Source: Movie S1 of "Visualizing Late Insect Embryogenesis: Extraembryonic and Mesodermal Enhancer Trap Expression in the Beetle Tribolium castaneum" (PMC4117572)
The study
The authors characterise three transposon enhancer trap lines of the flour beetle Tribolium castaneum by live imaging and fixed tissue, and map where the transposons inserted, to obtain markers for the second half of embryogenesis.

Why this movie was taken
It follows the serosa, an extraembryonic epithelium, late in development in one living, dechorionated egg of the line KT650, with no other treatment. EGFP (green, maximum intensity projection) marks serosal cells; it is not targeted to any compartment of the cell. The amnion, the other extraembryonic tissue, is unlabelled. Green is overlaid on a brightfield image (grey): embryonic tissue is light grey and the opaque yolk is black. Single panel, dorsal-lateral view, anterior left, dorsal up. The printed clock is in minutes relative to serosal rupture (0 min), running from -170 to 370 min, about 10 min per frame. Filmed at 23.5±1 °C. Scale bar 100 µm.

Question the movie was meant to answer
How do the serosal tissue and its cells change in position, extent and shape over this period, relative to the embryo and yolk?

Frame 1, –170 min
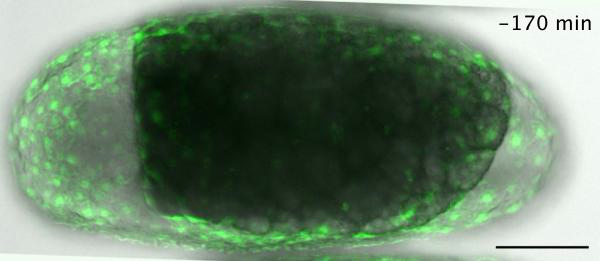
The serosa at this stage is an intact, one-cell-thick envelope around the whole egg contents, and EGFP marks its cells in this line. Beneath it lie the embryo, wrapped ventrally by the unlabelled amnion, and the yolk, still exposed dorsally because the flanks have yet to close over it. From other work in Tribolium, the serosa is a squamous epithelium of large polyploid cells that secretes a protective cuticle. Late in development it ruptures together with the amnion near the head, contracts back over the embryo, and condenses dorsally into a compact dorsal organ that sinks into the yolk, while the embryo's flanks close the back. The movie tests how serosal position, extent and cell shape change through this sequence.

Now, 170 min before rupture, labelled cells are spread over both poles, covering the pale head region and the posterior tissue, and along the dorsal and ventral margins, with no visible opening or retracted edge. Each cell shows mainly as a separate bright spot, probably its nucleus and thicker centre, where untargeted EGFP is deepest; the thin periphery is faint, as expected of flattened cells. Signal is weak over the mid-yolk, but the opaque yolk and imaging depth could cause that, so it does not demonstrate a gap.

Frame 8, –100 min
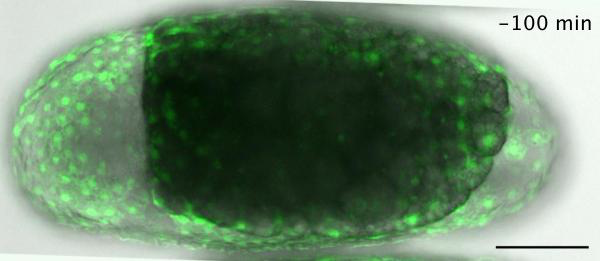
The serosa is still a closed, continuous sheet, and what changes is mostly a slow shift at the anterior end. Over the head, recognisable serosal cells keep their neighbours while drifting together about 7 µm posteriorly in 70 min. The anterior yolk front recedes by a similar 8–9 µm, so serosa and underlying contents appear to move as a unit. The posterior cells move only a few µm, slightly headward and ventrally, so this is not a simple drift of the whole egg. Slight shortening or tilting of the contents could explain it, possibly with early serosal tension, but the frames cannot separate these.

At the posterior, the yolk edge stays smooth until the last ten minutes, then becomes lobed and indented beside the pale tissue. This suggests local pushing by the embryo or a yolk rearrangement, not serosal retraction. Serosal cells remain scattered, with no opening or clear change in shape, so large-scale contraction has not begun.

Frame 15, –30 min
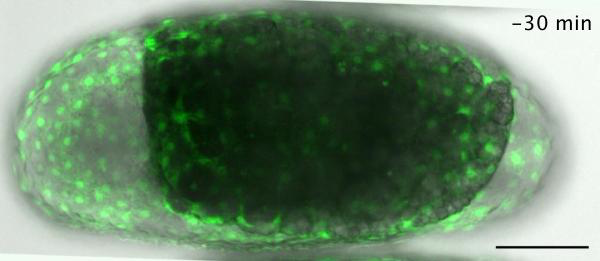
The serosa remains a closed envelope 30 min before rupture, and the clearest movement is in the yolk beneath it. The lobed posterior yolk edge smooths by –80 min, then a new cleft cuts into its dorsal corner by –30 min. The earlier indentation was therefore reversible rather than the start of a steady advance, probably reflecting yolk shifting under embryonic movement or intermittent tension.

At the anterior end, the ventral yolk corner rounds off and retreats slightly while the dorsal front stays nearly fixed, which would fit the head pressing or turning ventrally. Over the head, serosal cells remain separate and are not crowding together, so wholesale contraction has not begun.

Over the anterior yolk, some EGFP signal becomes branched and streaky from about –70 min, with briefer streaks elsewhere. Serosal cells may be stretching or dipping into yolk furrows, but clefts in opaque yolk could also let more light through, so this is not firm evidence of cell-shape change.

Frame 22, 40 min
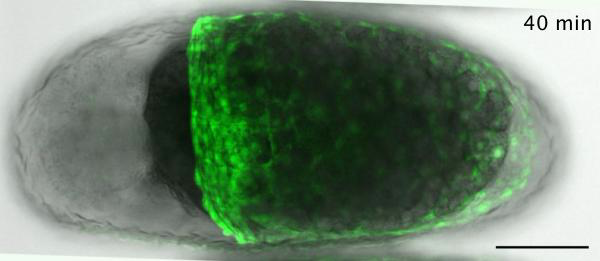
The serosa has ruptured and is contracting back over the yolk, uncovering the head. Between –30 and –20 min, serosal cells over the head shifted about 17 µm off the anterior pole as a sheet, and 3–4 µm more by –10 min, while the yolk front stayed nearly put. Tension was probably building in a sheet that still looked closed, although an opening could have begun out of view; in other embryos the amnion opens a few minutes before the serosa (PMC4786423). By 0 min the head is already bare and the free edge has reached the yolk, over 100 µm in ten minutes or less, suggesting release of stored tension. Retraction then slows to roughly 8–17 µm per 10 min, probably limited by active contraction and tissue resistance.

The edge is nearly level at 0 min and lies further back ventrally by 40 min, which fits an anterior-ventral opening. Behind it, cells pack into a dense band, many elongated along the rim, as expected if flat cells shrink in area and thicken, with the rim under circumferential tension. The yolk exposed ahead carries no EGFP; unlabelled amnion probably covers it, as it does in the serosa's wake in other embryos (PMC3828757). Posterior serosal cells still cap their end, only slightly withdrawn from the pole, so retraction is strongly one-sided.

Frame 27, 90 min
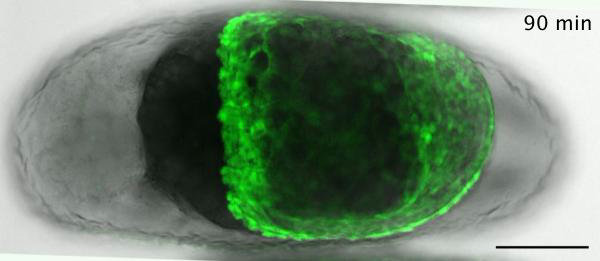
The serosa now contracts from both ends, so the strongly one-sided retraction seen up to 40 min was only a phase. Its anterior rim advances about 10 µm per 10 min until 60 min, then slows to a few µm. The posterior cap brightens and its cells crowd together by 70 min, then it slips about 40 µm off the pole within ten minutes, leaving the abdominal end bare. The posterior end of the yolk is pressed roughly 15 µm forward over the interval. Both fit other embryos, where the contracting serosal edge squeezes the abdomen and then snaps clear of it (PMC4786423); here the clearing itself falls between frames.

At the anterior rim, the smooth edge of elongated cells becomes scalloped with rounded, bulging cells from about 60 min. Flat cells are probably shrinking in area and growing taller, though the projection cannot show height directly.

The bare anterior yolk widens from about 45 to 85 µm, partly because its front bulges slightly headward. With the yolk indented from behind, this is consistent with the contracting serosa squeezing yolk forward. Whether amnion covers it remains unseen.

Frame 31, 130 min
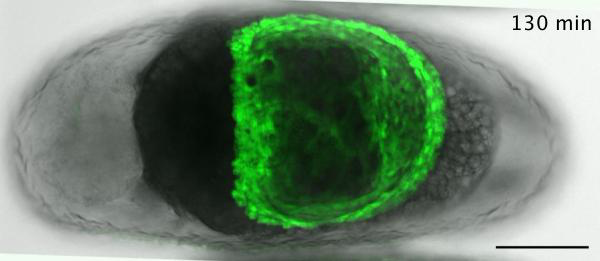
The serosa is now contracting mainly from its posterior side. The posterior rim moves about 55 µm forward in 40 min, fastest around 110 min, while the anterior rim advances only about 15 µm. Serosal tissue pulls away from the ventral margin too, so the sheet is becoming a smaller patch on the dorsal yolk.

At the posterior rim, a thin bright line becomes a dense band several cells deep with rounded cells at its edge, while cells just behind stay stretched along the rim. This repeats the anterior change and fits crowding and thickening under circumferential tension. The central serosa stays dim, so compaction is strongest at the margins.

From 110 min the retreating serosa uncovers globular material, probably yolk under a thin, translucent covering, possibly amnion. Its outer edge stays near the serosa's earlier position, so the serosa is sliding off it rather than dragging it along. The anterior yolk front bulges a few µm further headward, again consistent with squeezing.

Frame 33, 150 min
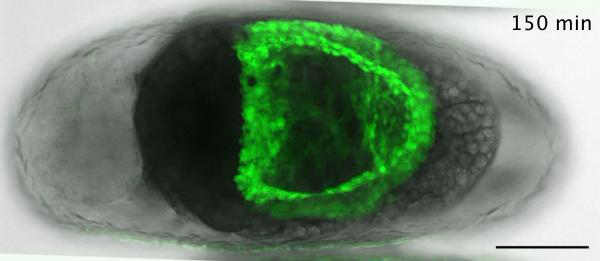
The serosa is shifting from simple shrinkage toward folding at its rim. Posterior retraction slows, to about 12 µm in 20 min, while the anterior rim moves about 10 µm, faster than before, so the two sides now advance almost equally. Around the dorsal, posterior and ventral margins, the single dense band separates into a sharp, bright inner ridge and a dimmer outer skirt. Dorsally and posteriorly the ridge moves inward faster than the outer edge; ventrally the skirt shows first near the posterior, then reaches further forward by 150 min. Because the skirt carries EGFP, it is probably serosal tissue, with the ridge marking a bend or thickening. A fold fits other embryos, where the ruptured edges fold medially as a serosa–amnion bilayer (PMC4786423), but cells piling up at different depths could look similar.

The dim centre narrows toward the posterior, where the strip between rim and stretched inner cells shortens, so compaction now spreads inward. This may be the start of a cup-shaped dorsal organ, but sinking is not demonstrated.

More globular yolk is uncovered posteriorly, and its outer boundary eases a few µm back toward the abdomen. The anterior yolk front hardly moves, so forward squeezing has paused.

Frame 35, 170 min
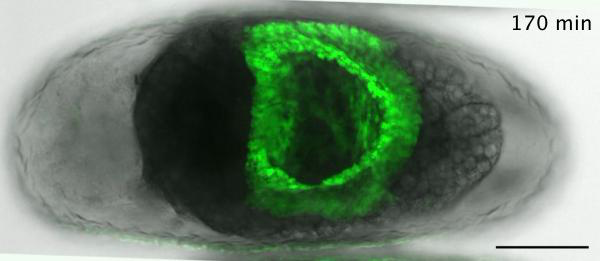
The serosa is now folding as well as shrinking: its bright ridge draws in, mostly from the posterior side, faster than its outer margin retreats. Posteriorly the ridge moves forward about 25–30 µm in 20 min, while the outer edge advances roughly 15 µm. The skirt between them widens and now reaches the anterior-ventral corner. Because the ridge outpaces the edge, the two are not simply shrinking together, which strengthens the case for a bend, probably with the ridge as the lip of a forming cup. The projection still hides its depth.

The D-shaped dim centre becomes a smaller oval, and the stretched cells inside the posterior ridge are drawn closer to it, so they are probably being gathered into the lip.

The anterior rim also retreats about 8–15 µm, most toward its dorsal half, becoming concave and less bright, so its margin is not retreating uniformly. The posterior globular yolk bulges slightly toward the abdomen while the anterior yolk front holds still, so the yolk squeezed forward earlier is probably recoiling.

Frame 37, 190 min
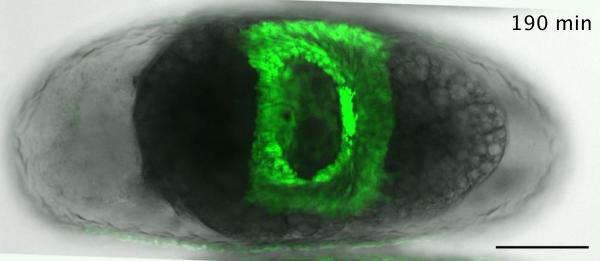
The serosal fold is closing mainly from its posterior side. The posterior ridge moves forward about 45 µm at a steady pace, while the skirt's outer edge advances about 20 µm by 180 min and then only about 10 µm, so the skirt widens. The dim centre narrows lengthwise but keeps almost its full dorsoventral height, so closure is directional rather than an even drawing-in of the whole ring. The anterior side barely moves and still lacks a sharp ridge at mid-rim.

By 180 min the stretched cells inside the posterior ridge are no longer distinct, and part of that ridge becomes intensely bright. They have probably been gathered into the lip, stacking more EGFP-filled tissue along the light path. This fits tissue rolling over the centre, although cell crowding could also contribute and depth remains hidden.

The skirt's posterior edge straightens and fine streaks appear in it, suggesting stretched cells. Posteriorly, the globular yolk bulges a few µm further toward the abdomen and its contour rounds out, consistent with continued recoil of yolk.

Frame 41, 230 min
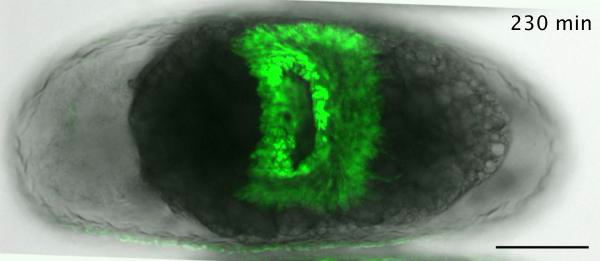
The serosal fold is narrowing to a slit as its posterior lip closes toward an almost stationary anterior side. The lip moves forward about 30 µm, more than half of that in the first ten minutes and then in smaller steps, so closure is slowing. The anterior rim shifts by only about 5 µm, confirming the asymmetry. The dim opening now also shortens dorsoventrally by roughly 15 µm, and rounded, bright cells extend along the ventral half of the anterior side, so compaction is beginning to involve the whole lip.

The skirt's posterior edge retreats only about 15 µm, so the skirt widens, as expected if tissue is being drawn over the lip. From about 210 min its straight edge frays into streaks, and a thin EGFP-positive strand lags posteroventrally, probably a residual tether. The skirt's dorsal and ventral anterior corners reach roughly 10 µm headward, perhaps pulled by adjoining unlabelled amnion.

The anterior yolk bulges about 5 µm headward, consistent with renewed squeezing; sinking of the serosa remains undemonstrated.

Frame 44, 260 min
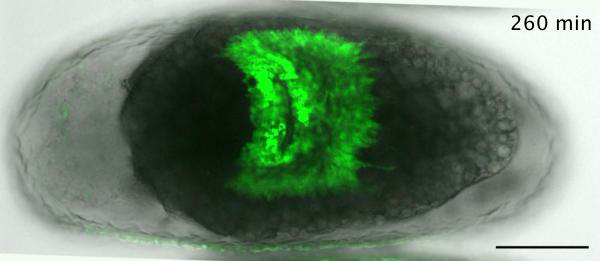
The serosal fold is now almost shut, and its tissue has begun to shift headward as it compacts. The slit loses most of its width by 240 min, then closes little more. The posterior lip advances about 10 µm by 240 min, pauses, then moves another 12 µm by 260 min. The anterior rim moves about 5 µm headward in each of the same two steps, so part of the lip's advance is carriage rather than closure.

The anterior yolk front bulges headward by roughly 10 µm in the same two steps, and the posterior yolk slightly toward the abdomen. The yolk is therefore probably being squeezed and may carry the serosa with it. In other embryos, undulating waves run forward over the yolk once the serosa has contracted dorsally, in the first phase of flank closure (PMC3828757); the stepwise motion could be their start.

The slit shortens by about 20 µm and the skirt's dorsoventral span by 15–20 µm, so contraction now acts across both axes. The skirt's posterior edge hardly retreats but becomes more spiky, suggesting cells stretched against uneven attachments. Downward sinking remains unproven.

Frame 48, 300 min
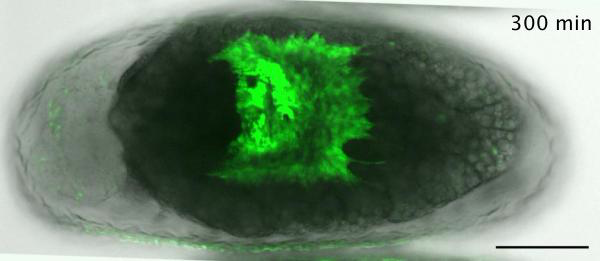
The serosal patch keeps compacting while it is carried back and forth with a net headward drift. It moves about 10 µm headward by 280 min and again by 300 min, and slips roughly 4 µm back at 270 and 290 min. The anterior yolk front advances in the same two steps, about 12 µm in total, and the slit ends 12–15 µm further headward. This strengthens the carriage idea. The rhythm resembles the undulating waves of early flank closure in other embryos (PMC3828757), though frames ten minutes apart cannot give its true period. The posterior yolk also becomes cleft near its pole.

The slit narrows and shortens, and separate bright patches on its posterior lip merge into one band, so cells are still being packed into the fold. The ventral margin retreats roughly 15 µm dorsally, more than the dorsal margin, whereas the posterior edge retreats only a few µm. By 300 min the skirt has drawn-out corners and a deep posteroventral notch beside the lingering strand, as expected of contracting tissue held at discrete points.

Sinking is still not demonstrated.

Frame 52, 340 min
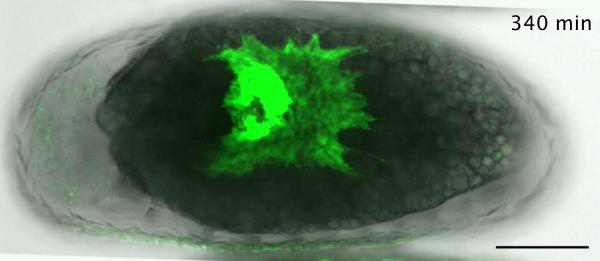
The serosal fold now seals over much of its length, and its tissue concentrates into one compact mass, as expected of a dorsal organ nearing closure. The change is abrupt: the slit shifts slightly back and forth but stays open until 330 min, then its dorsal half fills by 340 min, leaving a small ventral gap. The lips have probably met or overlapped, though the EGFP signal is saturated there and could hide a remaining cleft. The mass also shortens ventrally by roughly 10 µm.

The anterior yolk front and the middle of the rim again move about 13 µm headward, while the rim's dorsal part moves only a few µm, so this is not purely rigid carriage. The serosa steps forward by 320 and 340 min with a small recoil at 310 min, and posterior yolk clefts smooth and reappear, supporting intermittent squeezing. The embryo's ventral flank begins to show: at 330 min it rises dorsally by about 10 µm with repeated segmental blocks, then partly falls back by 340 min, suggesting that the flank shares the rhythmic motion.

The skirt's ventral margin retreats about 15 µm dorsally while its posterior edge scarcely moves. Its margins thin into spikes and the strand fades, probably reflecting tissue drawn inward against remaining attachments. Depth, and thus sinking, remains unresolved.

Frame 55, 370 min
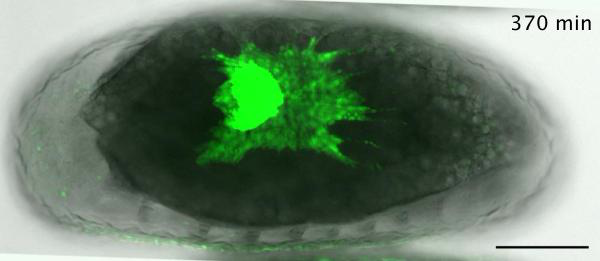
The serosal fold completes its apparent closure, and the tissue now forms one compact cap, as expected of a dorsal organ. The ventral gap left at 340 min becomes a notch opening onto the anterior rim by 350 min, shrinks by 360 min and is filled at 370 min. This supports the lips meeting or overlapping, though saturated EGFP could hide a remaining pit. The dense mass also loses about 10 µm at its ventral end, while its posterior lip moves a similar distance headward.

The embryo's ventral flank, with its repeated segmental blocks, reaches roughly 10 µm further dorsally and now stays high, as the skirt's ventral margin also retreats about 13 µm dorsally. Flank closure probably contributes, although slight rolling of the embryo could produce both changes. The anterior yolk and the serosal rim both advance about 11 µm headward, and the serosa again recoils briefly at 360 min, so the two are still carried together.

The skirt's posterior spikes fray into beaded strands, suggesting stretched attachments thinning or breaking. Wide skirt tissue remains on the yolk, so internalisation is incomplete and sinking is still unproven when the movie ends.

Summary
The serosa, a thin epithelium around embryo and yolk, acts as a contractile sheet: it opens, retracts dorsally, then folds into a compact mass. From –170 to –30 min it stayed closed, its flat cells well spaced. Cells over the head shifted about 17 µm off the pole by –20 min, and by 0 min the head was bare, suggesting release of stored tension; slower retraction then crowded cells at the anterior rim. The posterior cap held, pressing the yolk forward from behind, until it slipped off the abdominal pole by about 80 min, leaving a shrinking dorsal patch whose projected area halved by 370 min. From about 140–150 min a bright inner ridge separated from a dimmer skirt, probably a fold, and its opening narrowed from an oval (170 min) to a slit (260 min) and apparent closure (370 min). From about 240 min yolk and serosa moved headward in steps with small recoils and, from 330 min, the ventral flank reached further dorsally. Force generation, amnion behaviour and depth were not visible, so mechanisms remain inferred.

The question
The movie answers partly. Position and extent are clear: the serosa goes from covering both poles (–170 min), to a sheet withdrawn from the head (0–40 min), to a ring-like dorsal patch on the yolk (170 min), to a compact mass with a frayed skirt (370 min). Embryonic head and abdomen are uncovered first, then most of the yolk. Cell shape is only partly answered. Spaced cells become crowded, elongated along the rim and rounded, consistent with the flat-to-tall change known from sections (PMC3828757), but untargeted EGFP seldom resolves cell borders, projection hides height, and saturation hides late cells. Sinking into the yolk and completed dorsal closure are not shown.

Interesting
1. The two ends release separately: the anterior clears the head between –10 and 0 min, whereas the posterior cap slips free at 70–80 min. Squeezing and snapping over the abdomen is known (PMC4786423); whether the delay reflects the pole's curvature or a distinct attachment is a guess. Laser cuts on either side and more embryos would test it.

2. The fold closes asymmetrically, its posterior lip crossing toward a nearly fixed anterior side (170–230 min). Anterior anchorage or uneven contractility could explain this. I am confident of the asymmetry, and folding agrees with sections of other embryos (PMC4786423); membrane and myosin reporters with optical sections, plus local ablation, would distinguish the causes.

3. The skirt frays into spikes and beaded strands (260–370 min) while yolk and serosa shift headward in steps with recoils. The steps resemble the undulating waves of early flank closure (PMC3828757), and serosal cells may stay tethered to unlabelled amnion. The patterns are clear, the tethers and driver speculative; faster imaging with dual serosa–amnion labelling, and cutting strands, would test them.

